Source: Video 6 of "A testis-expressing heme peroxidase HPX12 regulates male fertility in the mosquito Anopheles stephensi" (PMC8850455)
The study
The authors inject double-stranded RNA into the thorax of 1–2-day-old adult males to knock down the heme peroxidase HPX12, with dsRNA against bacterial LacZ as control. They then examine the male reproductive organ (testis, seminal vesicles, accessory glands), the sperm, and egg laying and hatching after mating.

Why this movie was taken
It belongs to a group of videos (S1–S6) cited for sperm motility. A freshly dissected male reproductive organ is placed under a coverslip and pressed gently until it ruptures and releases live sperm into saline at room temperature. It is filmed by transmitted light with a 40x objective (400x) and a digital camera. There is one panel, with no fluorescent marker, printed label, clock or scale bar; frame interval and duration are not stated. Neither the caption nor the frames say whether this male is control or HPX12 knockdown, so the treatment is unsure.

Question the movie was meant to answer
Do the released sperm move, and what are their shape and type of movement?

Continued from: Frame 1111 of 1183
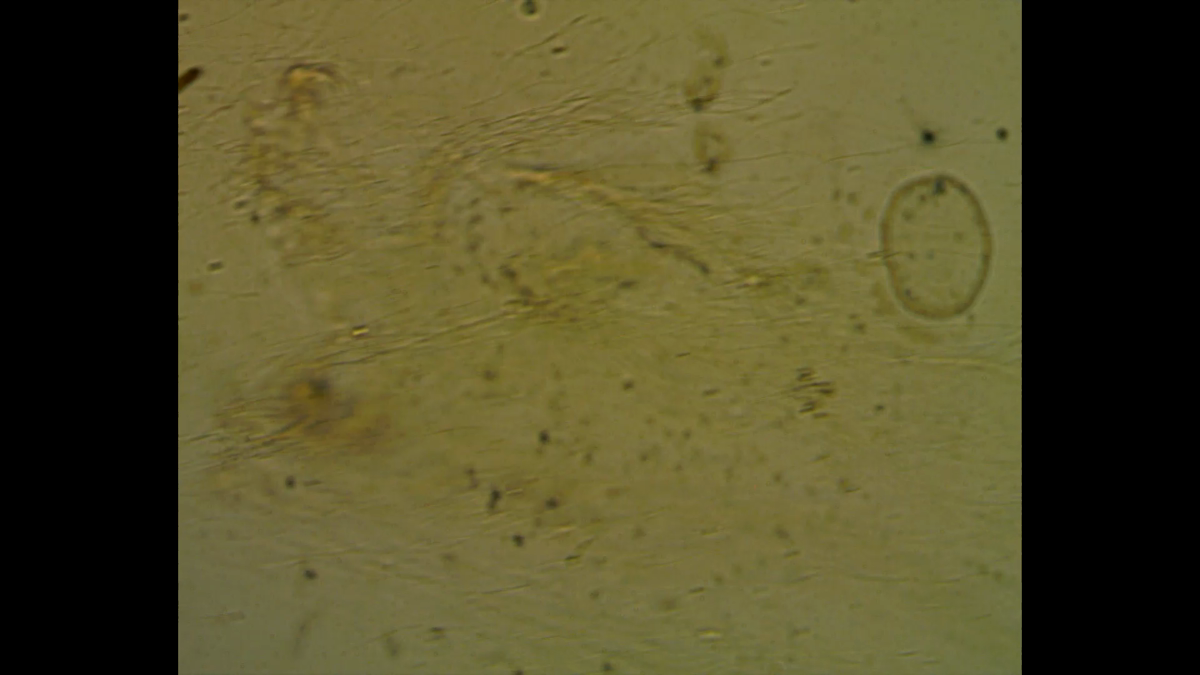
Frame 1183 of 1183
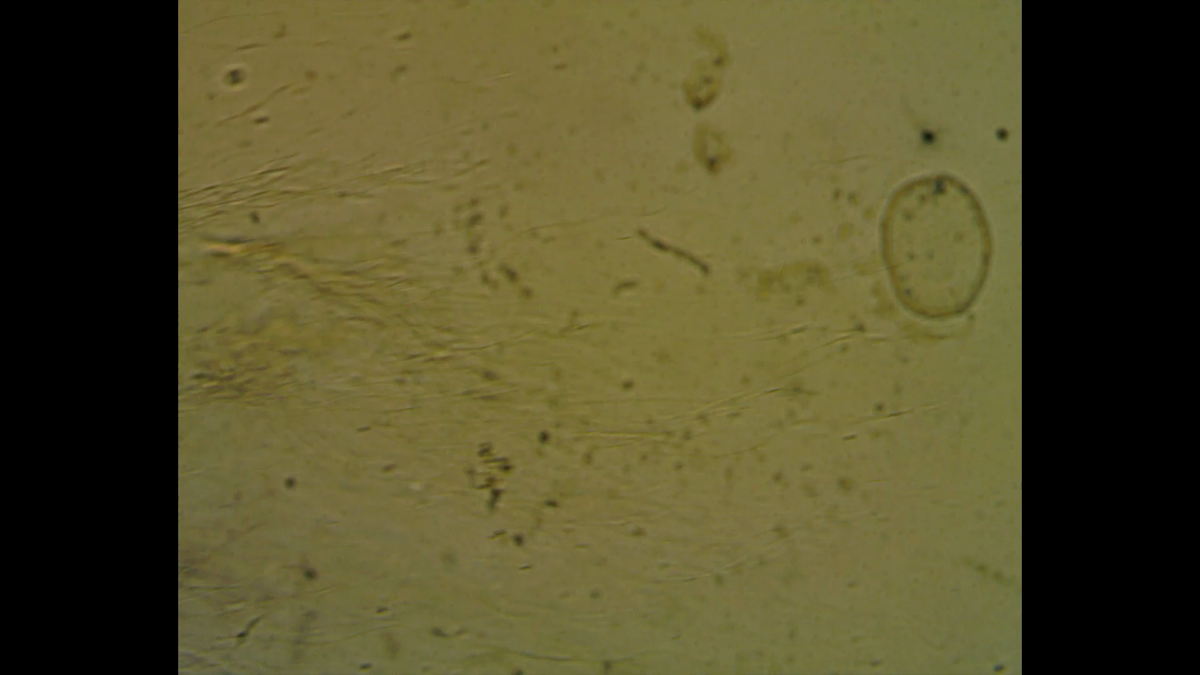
The sperm end the recording as they began, carried by the ruptured organ with no visible swimming. Torn strand, granule cluster and sperm slide together in one direction, come into sharp view, then start back the opposite way. Such a shared reversal comes from moving the specimen. In the two sharp views, the fan from the torn strand keeps its dense root and fraying edge, modestly supporting quiescence. The sparser tails in the final view are blur, not loss.

The saline beyond the fan holds only a few long tails, still extending outward from the bundle. If many sperm were progressively motile, some would probably have dispersed as free cells, unless tangling or adhesion held them.

Overall, the movie shows long, slender sperm without obvious gross damage, but no convincing beat from which to name a waveform; the clearest movement of a tail relative to its neighbours was the slow, one-way drift of a single isolated one. Small or brief beats remain possible. Stillness does not establish death, and it cannot separate missing activation, handling damage and HPX12 loss; that would need a control filmed the same way.

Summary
Mosquito sperm develop in cysts of sister cells and are stored in the seminal vesicles until mating. The axoneme bends the long tail as dyneins use ATP to slide its microtubules. Here pressure has burst the reproductive organ, and from frame 1 its sperm already lie in the saline: fanned bundles at the torn strand, parallel streams below it, and a loose fringe of single tails and probable heads.

While the preparation rests (about frames 91–313, 349–487 and 751–1045), these tails keep their bends and crossings apart from focus changes. The clear exception is one long, isolated tail above the tissue, which drifts slowly sideways (about frames 120–313 and 751–1045), one way within each rest and with its kink unchanged. Around frames 31–73, 319–343, 493–745 and 1051–1183, tissue, bristle and sperm travel together because the specimen is being moved. Afterwards the same arrangements return, as at frames 73, 715 and 751. The apparent combing and emptying during moves is blur. The sperm therefore look quiescent, probably held together by tangling or adhesion. Frame numbers are the only times available. Each picture is held for about six file frames, but new pictures keep arriving: small particles jiggle throughout the rests.

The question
This movie answers the question partly. I saw no swimming and no convincing flagellar beat. The best evidence is the unchanged fringe and fans at frames 223, 343, 649, 715, 751 and 901, across many new pictures. The single drifting tail moves without reversing, more slowly with time in the second rest, which fits relaxation or weak flow better than a beat. In Supplementary Video 3 of the same set, some tails wander among still neighbours, so movement of that size can be seen with this method. Small or brief beats could be missed. The sperm have slender, tapered probable heads and very long, thin tails, straight, curved or looped, without obvious gross damage (frames 1 and 751). No type of swimming can be named. Treatment is unknown, so this stillness cannot be assigned to HPX12 loss, handling or lack of activation.

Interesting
First, nearly all tails stay still, even loose ones, while one drifts (frames 751–1045). In *Aedes aegypti*, sperm in the seminal vesicles are mostly inactive and become rapidly motile in the female [PMC6898104], so these sperm may lack an activating signal; they may also have lost ATP or adhered to glass. I am fairly sure of the stillness, not its cause. Adding accessory-gland extract or a protease, with viability staining and high-speed imaging of both treatments, would test this, and would show whether the drifting tail is alive.

Second, bundles fanning from the torn strand stay coherent after release and repeated moves (frames 649 and 1183). Residual cyst packing, sticky secretion or simple tangling could hold them. Coherence is clear; its cause is a guess. Separately opening testis and seminal vesicle, then applying gentle flow or enzymes, could distinguish these.

Third, some resting tails form wide, smooth loops (frames 1 and 751). They may record curvature from storage, confinement or an arrested beat. The loops are clear, but their origin is uncertain. Imaging sperm inside intact vesicles, then after release, with ATP reactivation of permeabilised cells, would help.

